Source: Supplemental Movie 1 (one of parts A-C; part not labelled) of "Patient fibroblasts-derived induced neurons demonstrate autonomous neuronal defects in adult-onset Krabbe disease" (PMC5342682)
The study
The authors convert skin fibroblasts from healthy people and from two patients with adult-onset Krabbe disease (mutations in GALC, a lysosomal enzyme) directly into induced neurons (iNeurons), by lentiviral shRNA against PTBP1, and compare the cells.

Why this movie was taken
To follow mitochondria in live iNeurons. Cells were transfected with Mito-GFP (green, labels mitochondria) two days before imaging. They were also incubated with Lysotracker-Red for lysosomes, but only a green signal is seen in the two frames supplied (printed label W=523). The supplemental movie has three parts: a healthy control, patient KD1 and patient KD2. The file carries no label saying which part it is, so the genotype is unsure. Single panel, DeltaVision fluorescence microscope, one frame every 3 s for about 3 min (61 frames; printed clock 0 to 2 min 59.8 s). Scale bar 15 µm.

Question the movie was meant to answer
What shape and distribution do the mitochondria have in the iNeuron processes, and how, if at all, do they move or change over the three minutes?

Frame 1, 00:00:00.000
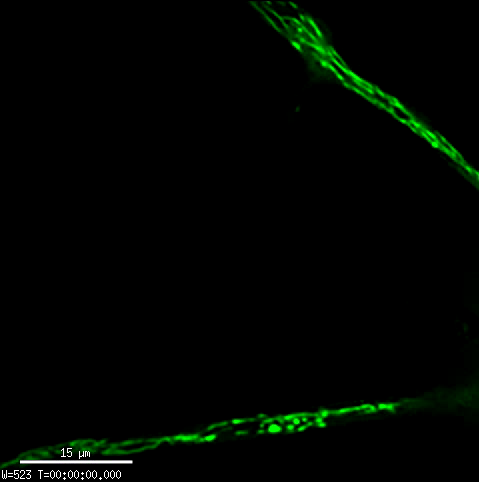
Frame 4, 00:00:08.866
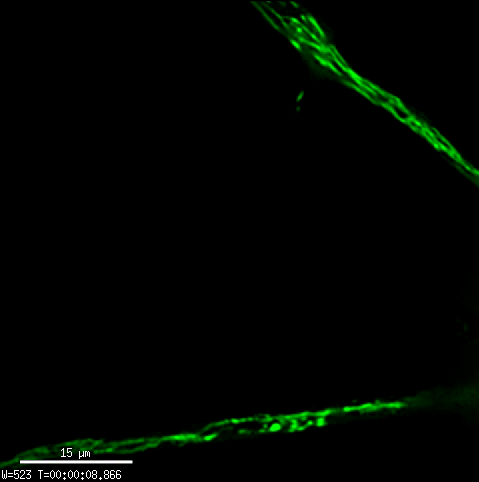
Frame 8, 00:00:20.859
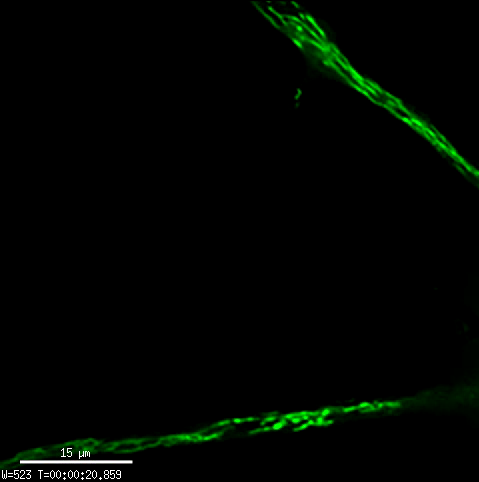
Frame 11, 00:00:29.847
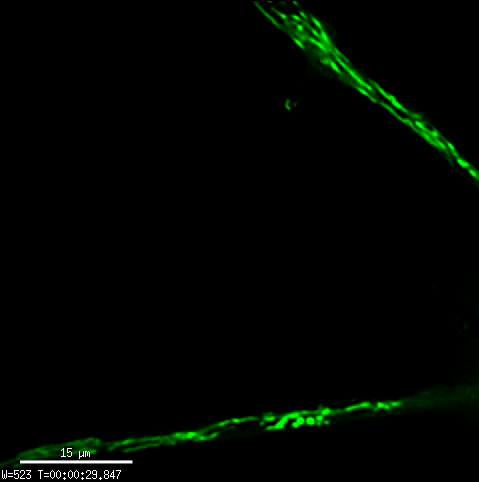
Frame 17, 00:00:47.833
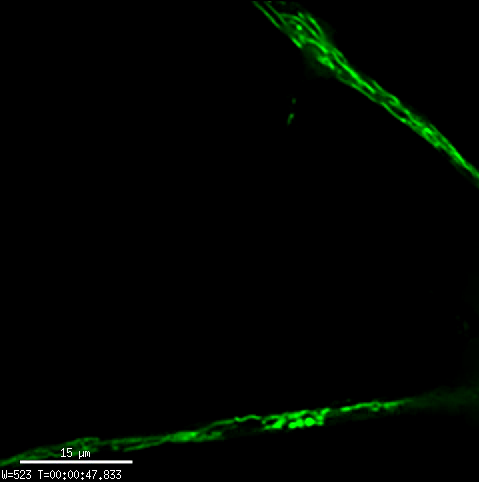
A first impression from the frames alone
A mitochondrion-sized rod appears outside the upper process within seconds. Seen: the small spot is already present in frames 1-2 with no rod beside it. By frame 4 a sharp rod about 1.5 µm long lies next to it; the notes first see it dim against the flank at 6 s. Inference: a mitochondrion may have left the process along a thin unlabelled branch, retraction fibre or nanotube, or been shed in a membrane-bound fragment. Migrating cells are known to shed mitochondria in migrasomes on retraction fibres, but nothing here identifies one. Entry from another focal plane is the main alternative. The background describes no extracellular or branch-borne mitochondria.

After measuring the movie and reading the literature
A mitochondrion-like rod appears outside a neurite
In one cell, a rod that looks like one mitochondrion is first seen at a pointed corner of a neuron-like process and 3 seconds later lies about 2.4 micrometres further out, where it bends, pauses and jumps; a thin, unlabelled piece of cell around it is the likeliest reason but was not seen.

This rests on one rod in one cell, and the test that would decide what holds it, a membrane stain or z-stack, was not made. The only path test possible was inconclusive: 3.1% of random rays off the process edge are as bright as the corner-to-spot line.

The first reader was right about the pixels. In frames 1 and 2 only a small dim spot lies outside the upper process. At 6 s a blurred object sits against the pointed flank corner, and at 8.9 s a sharp rod 1.8 µm long stands 2.4 µm further out, beside the spot. No splice or drift jump explains it, and it stays to the end.

The likeliest reading, at about 55%, is a mitochondrion travelling from the corner into a thin branch or veil that Mito-GFP does not label. The order of positions fits. A lysosome reaches furthest into the same corner in frames 2-4 and then withdraws, so living cytoplasm extended there. The rod bends, and its steps mix long pauses with sudden moves, which simple diffusion does not give (50 clean steps). Fine actin side-protrusions are visible in the paper's fixed iNeurons (Fig. 5D-E). The extension, its owner and the driving force are inference, and the rod cannot be traced to a mitochondrion inside the process.

Several measurements weaken this. The rod is blurred at half brightness in frame 3 and fades again later, so entry from another focal plane keeps about 25%. Its mean squared displacement shows no plateau to 48 s, so it is not proved to be held. Its sideways excursions need a sheet or several branches. An apparent link between spot and corner vanished after detrending. Shedding has no positive evidence; a loose fragment that sticks now and then would move similarly.

The field matches the KD2 panel of Fig. 6A. The passages and figures I read describe swollen, accumulated and slower mitochondria, not this rod. No rod-sized detached object appears in 2 other Mito-GFP fields, control and KD1, but one event among three cells says nothing about disease.

Mitochondria moving in thin nanotubes between cells have been filmed with a membrane stain (PMC10195781), and branch-site and migrasome-borne mitochondria are described. What remains new is only the setting. A membrane dye with fast z-stacks would decide: a neck continuous with the flank means a branch, a membrane from another cell means a neighbour, a sealed membrane with no neck means shedding.

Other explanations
(1) Entry from another focal plane, about 25%: frame 3 is blurred and half as bright, and the rod later dims and recovers, so axial change is real. Against: it is first seen touching the corner and then further out. A rod in an extension above or below focus would join this rival to the best reading. (2) Shed mitochondrion (migrasome, vesicle or debris), about 12%: for it, no path is visible, the rod wanders widely and mean squared displacement has no plateau. Against: no carrier, fibre or membrane seen; long pauses with sudden steps do not fit simple free diffusion, though intermittent sticking or medium flow would also give them. (3) Nanotube to another cell, about 3%: no second labelled cell is reached. (4) Bacterium or fluorescent debris, about 4%: against it, strong bending and stillness for up to about 20 s (frames 37-44). (5) Splice, drift or compression artefact, <1%.

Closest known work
Nearest opened: PMC10195781 (passages), time-lapse of mitochondria moving in nanotubes from microglia to neuronal cells. Same: mitochondria in thin membrane extensions. Differs: actin/membrane stain, two cell types and a visible bridge there; none here. Also opened: PMC9023195 (passages), review of migrasomes discarding damaged mitochondria; nothing here identifies a migrasome. PMC8899016 (passages), stationary mitochondria mark sites of axonal filopodia and branches; no exit event. Abstracts only: PMC6887118, PMC10023159. What is left as new: only the setting, one timed instance in a GALC-mutant iNeuron; no new mechanism.

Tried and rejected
Measurements that went against or did not support the best reading: (a) path test: the line mean 0.67 against 0-0.17 on six parallel lines looked good, but with random rays as the null 3.1% are as bright, so the path is not shown; (b) mass balance: edge haze falls by a similar amount in every interval, so the rod cannot be traced to the process; (c) tether of spot to corner: r 0.85 raw, -0.06 detrended; the corner's retreat may be haze leaving focus, since the process moved only about 4 px; (d) mean squared displacement has no plateau to 48 s. My first statement that diffusion was rejected had no formal test; now tested on 50 clean steps, simple Gaussian diffusion is rejected, intermittent sticking is not. My first lysosome figure (y 74-78 by frames 8-10) is corrected to 74-76. Also rejected: splice or drift; red bleed-through or lysosome identity, no red at the rod. The first search for similar objects printed only a sample; repeated in full, 0 rod-sized detached objects in 2 fields; its total for this movie (111) also includes other objects and pieces of the lower process cut by the crop, so it is only a positive control.

